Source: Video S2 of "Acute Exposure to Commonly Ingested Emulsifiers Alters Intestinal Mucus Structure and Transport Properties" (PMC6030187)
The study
The authors expose intestinal mucus to two food emulsifiers, carboxymethylcellulose (CMC) and polysorbate 80 (Tween), and test mucus structure and the movement of nanoparticles and bacteria through it.

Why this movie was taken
It is one of six videos (S1-S6) of E. coli MG1655 carrying a GFP plasmid, so the bacteria are the bright objects. Bacteria were mixed with maleate buffer (MB, control), 1% CMC or 1% Tween for 5 min, then dosed into collected pig small-intestinal mucus or into MB. Which of these six combinations this file shows is not stated. Single panel, fluorescence on an inverted microscope. The coloured circles and lines appear to be overlays from tracking software (ImageJ Mosaic), marking detected bacteria and their paths; they are not fluorescence. The methods give 20 s recordings at 30 frames per second; the file has 573 frames. No clock or scale bar is visible.

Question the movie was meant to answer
How do individual bacteria move in this medium, how fast and along what kind of paths, for comparison with the other conditions?

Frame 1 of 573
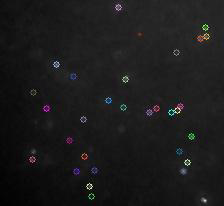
The system is a dilute population of E. coli MG1655, each cell making GFP from a plasmid, suspended either in pig small-intestinal mucus or in maleate buffer. In other work, E. coli swims by turning a bundle of flagella with ion-driven motors: counterclockwise rotation pushes the cell through a fairly straight run, and clockwise switching loosens the bundle so the cell tumbles and reorients. In buffer, runs typically reach tens of micrometres per second. Mucus is a hydrated mesh of mucin glycoproteins with lipid, DNA and debris, which can slow, deflect or trap a cell. CMC, a long anionic polymer, could thicken the medium or alter the mesh; Tween, a surfactant, could disturb its lipid and hydrophobic contacts. The movie asks how much of that swimming persists here.

At the start the bacteria lie mostly as scattered single cells, with nearly thirty marked by the tracker and a few close neighbours, including three at the upper right, that could be chance encounters or loose association. Faint, blurred spots are probably cells above or below focus, so the population occupies depth and cells may swim out of view. No paths exist yet, so one frame cannot separate swimmers from drifting or trapped cells, and the unstained medium does not reveal which condition this is.

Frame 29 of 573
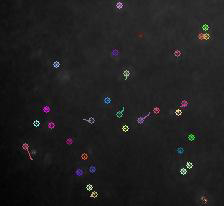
The population now divides by behaviour: a handful of bacteria travel while most hold their places. The farthest-moving cell, near the left edge, hardly shifts at first, then heads steadily away. Several others, including two mid-field cells, lay down short, gently bent paths over the same interval. Because these cells head in different directions past stationary neighbours, uniform flow or stage drift cannot explain them. Persistent headings also fit poorly with Brownian jiggling, so slow flagellar swimming is the likeliest cause, though local currents remain possible. No sharp, tumble-like turn is evident.

The stationary cells could be caught in mucin mesh, stuck to glass, or have idle motors; their position alone cannot tell. One close pair separates as a member moves off, favouring chance proximity over adhesion there. Another cell moves slightly, then loses its marker and leaves only a blurred spot, probably passing out of focus. Without scale or reliable timing, speed and medium remain unresolved.

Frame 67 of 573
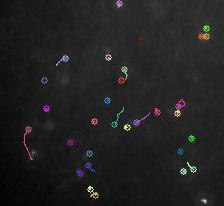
The bacteria now move in stops, starts and turns, so motility in individual cells looks intermittent. A cell in the upper left that had held its place sets off along a nearly straight path, while one mid-field traveller slows and then stalls. The left-edge cell keeps going but swings its heading gradually around. On the right, a cell curls through a small loop and ends near where it began.

These reversals and differing headings still argue against bulk flow. Slow flagellar swimming, interrupted by reorientation or contact with mucin or glass, is one explanation. However, the winding, short paths weaken my earlier case against passive motion, and Brownian wandering could account for some of the smaller ones. The stalled cell may be hindered by its surroundings, but a mesh is not visible.

Several cells blur or sharpen, probably by changing depth. Marker loss alone does not mean departure: one bright body at lower right remains visible without one, and a mid-field cell appears to be relabelled in place, which shortens its recorded path.

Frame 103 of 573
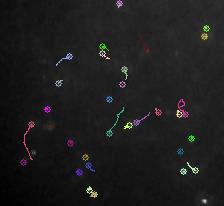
Single bacteria keep switching between moving and pausing, and none makes a long dash. The looping cell on the right leaves its loop and passes close to a neighbour that barely shifts. The upper-left starter slows and bends its path, while the mid-field traveller that stalled earlier stays put. Another mid-field cell and a dim cell near the top keep fairly steady, differing headings, which suggests slow propulsion rather than shared drift. Two upper-middle neighbours shift the same way, but one after the other, so a local current or yielding material there remains possible.

The tracked cells advance only a few body lengths at most. Vigorous swimmers in buffer typically cover about ten body lengths per second, so hindered swimming is plausible, though weak motors, a thicker liquid or the uncertain timing could also explain it.

A blurred cell at left sharpens and is then tracked, supporting movement through depth; others fade, so paths end without cells stopping.

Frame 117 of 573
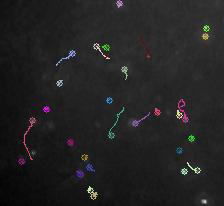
Two upper-middle bacteria now part ways, so their motion is individual. One advances up and to the left in a short burst, then almost stops, while its neighbour doubles back along its own path. My earlier suggestion that a current or yielding material carried both now looks weaker, though a tethered cell could still recoil. The burst fits a flagellar run; the reversal could be a tumble, a collision with the surroundings or Brownian wandering.

The long-path mid-field cell pauses, then turns off at a clear angle. In other work, E. coli confined in porous media alternates such hops with trapping until it reorients and escapes. That may apply here, but no mesh is visible. The cell leaving its loop keeps going past its nearly still neighbour, so whatever holds that neighbour is local to it, or its motors are idle.

Two mid-field cells lose their markers: one leaves a blurred glow, probably having shifted in depth, and the other almost vanishes.

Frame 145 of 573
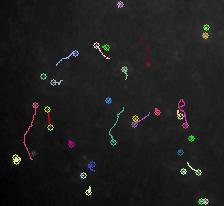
Several bacteria resume moving after pauses, each on its own heading, which fits intermittent propulsion better than shared flow. The left-edge cell advances, halts briefly beside a still neighbour, then continues the same way. A stall without a sharp turn suggests a passing obstruction or a lapse in thrust more than a tumble. The upper-left cell restarts late, and a formerly still cell below it creeps leftward.

The long-path mid-field cell and the cell that left its loop both hold their headings, so active swimming remains likelier than Brownian wandering for them. By contrast, the upper-middle cell that made the burst stays almost where it stopped, consistent with trapping, sticking or idle motors.

The new straight link near the left-edge cell is probably a tracking mismatch: it joins two places already occupied by separate bacteria, so it should not count as a fast run. Several lower cells lose markers and others gain them, consistent with shifts in depth, though faint cells may simply cross the detection limit.

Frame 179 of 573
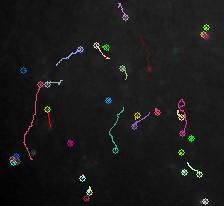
Individual bacteria keep exchanging movement for rest. The topmost cell, still until now, breaks away on a nearly straight path, so its earlier stillness was not permanent attachment or lost motility; escape from a local trap, release from the glass or renewed thrust could explain the start. Meanwhile the upper-left cell advances and then stalls, and the cell creeping leftward below it slows almost to a stop.

The left-edge cell travels farthest. It bends toward that leftward creeper and slows as the two come close. Crowding, a shared obstacle or chance could bring them together, and nothing yet shows adhesion. The looping cell moves on past its old neighbour, curves slightly and comes to a halt late in the interval, while the long-path mid-field cell keeps a slow, even pace. One cell halting as another keeps going points to a cause local to each cell.

At the upper right, the lower body again reads as two spots, as it did at the start of the movie. Two cells lying almost on top of each other and shifting in position or focus would explain this; division is unlikely over so short a time. The suspect straight link stays frozen on a still cell, supporting a tracking mismatch.

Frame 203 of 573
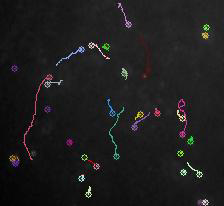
Pausing in these bacteria again proves reversible. The mid-field cell above the long-path swimmer, still until now, sets off early and keeps one heading, while the upper-middle cell that had stopped after its burst makes another short leftward hop and stops again. Permanent attachment or dead motors therefore cannot explain their pauses; temporary trapping, weak surface contact or renewed thrust could. Meanwhile the looping cell stays where it halted, and the upper-left cell barely advances.

The left-edge cell rounds the former leftward creeper and moves on, while the creeper stays put. This argues against lasting adhesion between them; steric or hydrodynamic deflection could have helped bend its path. The topmost and long-path cells keep their headings, still favouring slow propulsion over shared drift. Another upper-middle cell retraces part of its short path, which Brownian motion or recoil could also produce.

The upper-right split body reads as one again, as expected if two nearly overlapping cells slip in and out of focus. The old straight link vanishes while its cell remains, and a new one joins two low, faint bodies, probably another mismatch.

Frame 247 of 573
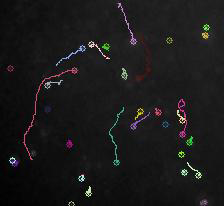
The bacteria still alternate between travelling and holding, and turning is now clearer. The left-edge cell, past the former creeper, swings onto a new rightward course and keeps to it with uneven pace. Such sustained travel without its neighbours fits flagellar swimming far better than Brownian wandering. The topmost cell hesitates, then resumes its old heading, so its pause needed no reorientation. The dim upper-middle cell, by contrast, pauses and hooks leftward; a tumble or deflection by an obstacle could explain that.

The long-path mid-field cell advances briefly, then stops outright, while the looping cell remains stalled. Trapping, sticking or lost thrust remain possible. The cell above the long-path swimmer continues steadily under new labels, then vanishes, probably by leaving focus. A faint upper-right cell also creeps up and left through several relabellings. Track breaks therefore undercount the movement of dim cells, and short paths need not mean confinement. The suspect lower link has also disappeared, supporting a mismatch.

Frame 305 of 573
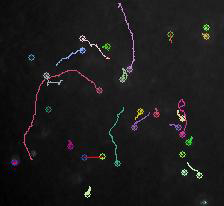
Turns and restarts now stand out against long stalls. The left-edge cell continues past the upper-left group and curves smoothly downward to the right, slowing midway and then recovering, which suits sustained flagellar swimming without a sharp tumble. The former leftward creeper restarts roughly perpendicular to its old path, then slows again. Its rest was reversible, and reorienting before escape, as reported for E. coli in porous media, is plausible here. The burst cell also resumes its old up-left course, so not every restart needs a turn.

The topmost cell keeps going but bends toward a nearly still neighbour, which shifts slightly away as they close. Hydrodynamic or steric pushing could explain this, as could chance. The long-path, looping and upper-left cells remain essentially stalled, so travel still depends on the individual cell.

A dim cell seems to move right through relabelling toward the stalled looper. The new straight link in the lower mid-field spans two separately detected bodies, so it is probably another mismatch.

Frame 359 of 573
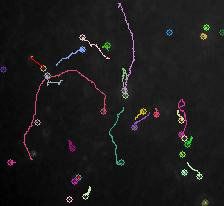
Two bacteria now travel as a pair. The topmost cell's nearly still neighbour moves steadily downward, and the topmost cell lags, then turns in behind it until they almost touch. Their shared heading weakens my earlier suggestion of simple pushing, because the neighbour moved off while a gap remained; hydrodynamic coupling, a common path through the medium or a local current fits better. A wider current is unlikely, since a nearby mid-field cell only edges to the right and others hold still.

The left-edge cell keeps its diagonal course, then turns clearly downward and runs on. This is its sharpest turn in some time, and a tumble or deflection could cause it. The stalled long-path cell restarts late, roughly sideways to its old path, again resembling reorientation before escape from a trap. The looping, upper-left and burst cells barely advance.

The dim cell nearing the looper loses its marker close by, so contact is unproven. The new straight link at upper left appears abruptly and is probably a mismatch.

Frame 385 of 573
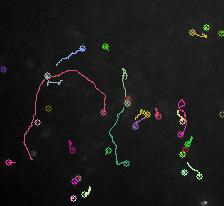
The trailing pair of bacteria stays together, but the pace falls. Both cells edge a little further downward and right, then read as one spot before a second marker returns just behind the leader. The topmost cell's path therefore probably ended because the two images overlapped, not because the cell left. Contact, mucin snagging or shared flow could hold them close, and adhesion remains unproven.

The left-edge cell, the most persistent swimmer, now almost stops after its downward turn, so even strong runs end in stalls. By contrast, the long-path cell slowly continues sideways, and one upper-right cell creeps leftward from a still neighbour. A mid-field cell bends down and right, doubling away from its old heading. These separate directions fit intermittent flagellar propulsion better than a shared current, though slow wandering could explain the shorter moves.

The burst cell inches onward, then loses its marker, probably through a change in depth. The upper-left straight link disappears, supporting a mismatch.

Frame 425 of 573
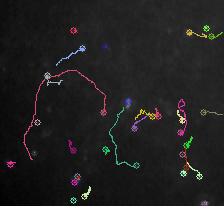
Fresh travel comes from bacteria that had been quiet or dim, while the earlier best swimmer is idle. A cell at the right edge heads steadily leftward, and a dim cell at lower right moves downward at a similar pace, passing a nearly still neighbour and closing on another. An upper-right cell moves down and left, while the long-path cell keeps its rightward course. These simultaneous, differing headings strongly favour self-propulsion over shared flow. The left-edge cell stays stalled after its downward turn, without even a visible jitter. A cell with idle motors in free liquid should wander by Brownian motion, so a physical hold by the surroundings or the glass is likelier than lost thrust alone, unless the liquid is very thick.

The trailing pair stops advancing. A second marker reappears just behind the leader, then the leader's marker vanishes, leaving a blurred glow. The cells probably remain close at different depths, so the lost path is not an escape. A mid-field cell also creeps right until it nearly touches a slower neighbour, but such close approaches do not prove adhesion.

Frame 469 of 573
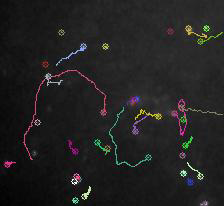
The looping bacterium ends its long stall by nearly reversing. It starts slowly, climbs back past its old neighbour, then veers left. Its stop was therefore reversible. Reorientation before escape from a trap is plausible, and so is simply backing out: in other work, jammed E. coli escape by reversing with a head-to-tail change [PMC7326100]. The neighbour stays put but is relabelled as the looper passes, so passing that close again leaves no lasting adhesion.

The trailing pair stirs as one body. Its long axis swings from nearly along its old downward path to nearly crosswise, and it shifts right by about a cell length while the two stay close. Two cells turning together suggests a physical link or a shared snag, although both are blurred.

The right-edge cell runs steadily leftward into the area of the old loop, and the long-path cell bends up and right. A mid-field cell, long confined, heads off up and left. These opposed headings keep flagellar propulsion ahead of shared flow. The left-edge cell remains stalled.

The mid-field creeper merges with its slower neighbour and one marker is lost, probably because their images overlap. At lower right, a marker appears beyond the cell that the dim mover was approaching; the mover may have passed it, but the gap in tracking leaves this unproven.

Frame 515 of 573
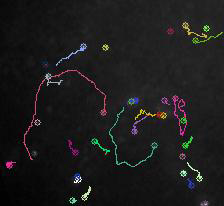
The formerly looping bacterium keeps climbing alongside its old loop, slowing toward the end, so its escape from the stall lasted. The long-path cell bends smoothly upward and quickens late, which suits continued flagellar propulsion better than an abrupt tumble. An upper-right cell moves up and left while its lower neighbour heads left, and a faint upper-left cell slides down and left through relabelling before disappearing, probably out of focus.

The right-edge cell loses its track in the loop area. A cell then appears just beyond, still moving leftward and slightly up, so it may have crossed there without being caught, though the gap leaves its identity uncertain.

The mid-field creeper inches right and a second marker returns just behind it. This supports overlapping images, with the creeper perhaps passing its neighbour; lasting adhesion remains unproven. The left-edge cell stays stalled, and the trailing pair remains close and essentially still despite marker changes.

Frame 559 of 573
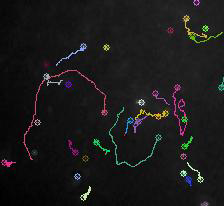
More long-held bacteria break free. The mid-field cell that travelled early and then stalled reverses, going back up and right beside its old path, and another appears nearby and moves up and right at almost the same time. The trailing pair sets off too: its glow slides to the right by more than a cell length along its own long axis, with both cells still together. Even very long stalls therefore end. Thrust directed along the pair's axis, or release from a common snag, could carry the pair.

The looping cell picks up pace again and bends up and right, and the long-path cell continues upward. The probable right-edge swimmer runs left, then turns up and left. So many upward headings weaken this interval's case against shared flow: a current could carry free cells past neighbours held in mucin or on glass. Still, the pair moves right, a cell at the right edge moves downward, and the paths bend independently, so flagellar propulsion remains likelier; the two mid-field neighbours could be locally coupled.

The creeper edges right and now shows a clear gap from the cell behind, which further weakens lasting adhesion there. The left-edge cell stays stalled. At lower left, a long-confined cell inches outward, consistent with a loosening trap or slow wandering.

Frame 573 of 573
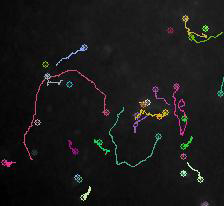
Bacteria are still switching between rest and travel as the movie ends. The trailing pair keeps moving right, and late on a second marker returns over the blurred cell behind the brighter one, about a cell length back. The two have stayed together through a turn and a fresh run, so a lasting association now looks likelier than a chance meeting; contact, a shared mucin strand or failed separation after division could link them.

The right-edge cell keeps moving downward, while the probable right-edge swimmer climbs briefly and then holds. The looping and long-path cells barely advance, so these unequal paces and headings again disfavour shared flow. The left-edge cell, motionless for so long, suddenly edges right by about half a cell length. Because it had not jittered before, the start of a release or renewed thrust is likelier than Brownian motion alone. A cell in the lower mid-field turns back rightward, a reversal that a tumble or local obstacle could cause. The two locally coupled mid-field neighbours end with one lost marker, probably through confused identities.

Overall, slow, intermittent swimming with reversible stalls suggests hindrance, but the movie cannot identify mucus, CMC or Tween as its cause.

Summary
In other work, E. coli swims with rotating flagella, in runs broken by tumbles; a mesh or thick liquid can turn this into hops and stalls. Here, GFP-expressing cells began scattered (frame 1), and by frame 29 a few travelled while most held position. By frame 117, bursts, bends and a small loop had appeared.

The left-edge cell made the longest excursion, climbing, rounding a neighbour and swinging rightward by frame 247. It turned downward before frame 359, stalled by about frame 372 and stayed motionless until a slight shift at the end. The long-path mid-field cell stopped near frame 225, restarted sideways just before frame 359 and ended in a broad upward arc. The looping cell stalled from about frame 175, then reversed and climbed between frames 425 and 515. The topmost cell fell in behind a neighbour by frame 359; the pair turned together (frames 425–469) and moved right together from about frame 540. The early mid-field traveller, stalled since about frame 50, reversed after frame 515.

Stalls were therefore often reversible, and independent headings favour slow flagellar swimming over shared flow. The frames advance without repeats, so the stated 30 frames per second would give about 19 s, matching the reported 20 s recordings.

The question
The movie answers this partly. Path type is fairly clear: a minority of bacteria follow long, bending, interrupted paths, while many stay confined or wander briefly. Frames 117, 247, 425 and 573 show this best. Frames 425 and 469, with movers on opposed headings, argue most strongly against shared flow.

Speed can only be estimated, without a scale. If a cell image about six pixels long is one body length and the rate is 30 frames per second, the left-edge cell averaged roughly two body lengths per second and peaked near three or four. That is slow for E. coli in buffer. In a related study with the same strain and a similar setup, cells averaged about 16 µm/s in maleate buffer and 8 µm/s in pig mucus [PMC6303031]. Among the companion movies, the faster tracks of three ran about two to five times as fast as those here, and one was similarly slow. Hindrance is likely, but weak motors could also slow cells. Lost and mismatched tracks bias path lengths, and unstated conditions prevent separating effects of mucus, CMC and Tween.

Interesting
1. Some stalled cells restart on a new heading (long-path cell, about frame 359; looping cell, frames 425–469; early mid-field traveller, after 515), while the topmost cell resumed its old one by frame 247. In a porous gel, trapped E. coli keep reorienting with flagella still bundled until they escape [PMC6502825], so a stall need not mean idle motors. Confidence in the restarts is high, in the mechanism low. Compare smooth-swimming cheY mutants and label flagella.

2. Mobile and nearly fixed cells coexist; one upper-right cell holds its place within a fraction of a body length throughout, and the stalled left-edge cell hardly jitters. A free cell with idle motors should wander more, so local trapping or glass contact is likelier. The related study suggested that weakly motile cells may stick to glass in plain buffer and that mucus may prevent this [PMC6303031]. Confidence is high for the difference, low for the cause. Track non-motile mutants and inert beads together at several depths.

3. Two cells meet, then turn and travel as one (frames 359–573). Confidence is moderate that they stay together and low for what links them. Image such pairs at higher resolution with stained mucin.

4. The left-edge cell arcs clockwise (frames 179–359), whereas the long-path cell arcs counterclockwise (frames 425–573). E. coli near one glass surface typically circles with one handedness, although surface properties can change it [PMC4438609], so surface circling alone may not explain both; obstacles or wandering headings might. Confidence is moderate for the arcs and low for the cause. Measure curvature against height in three-dimensional tracks.

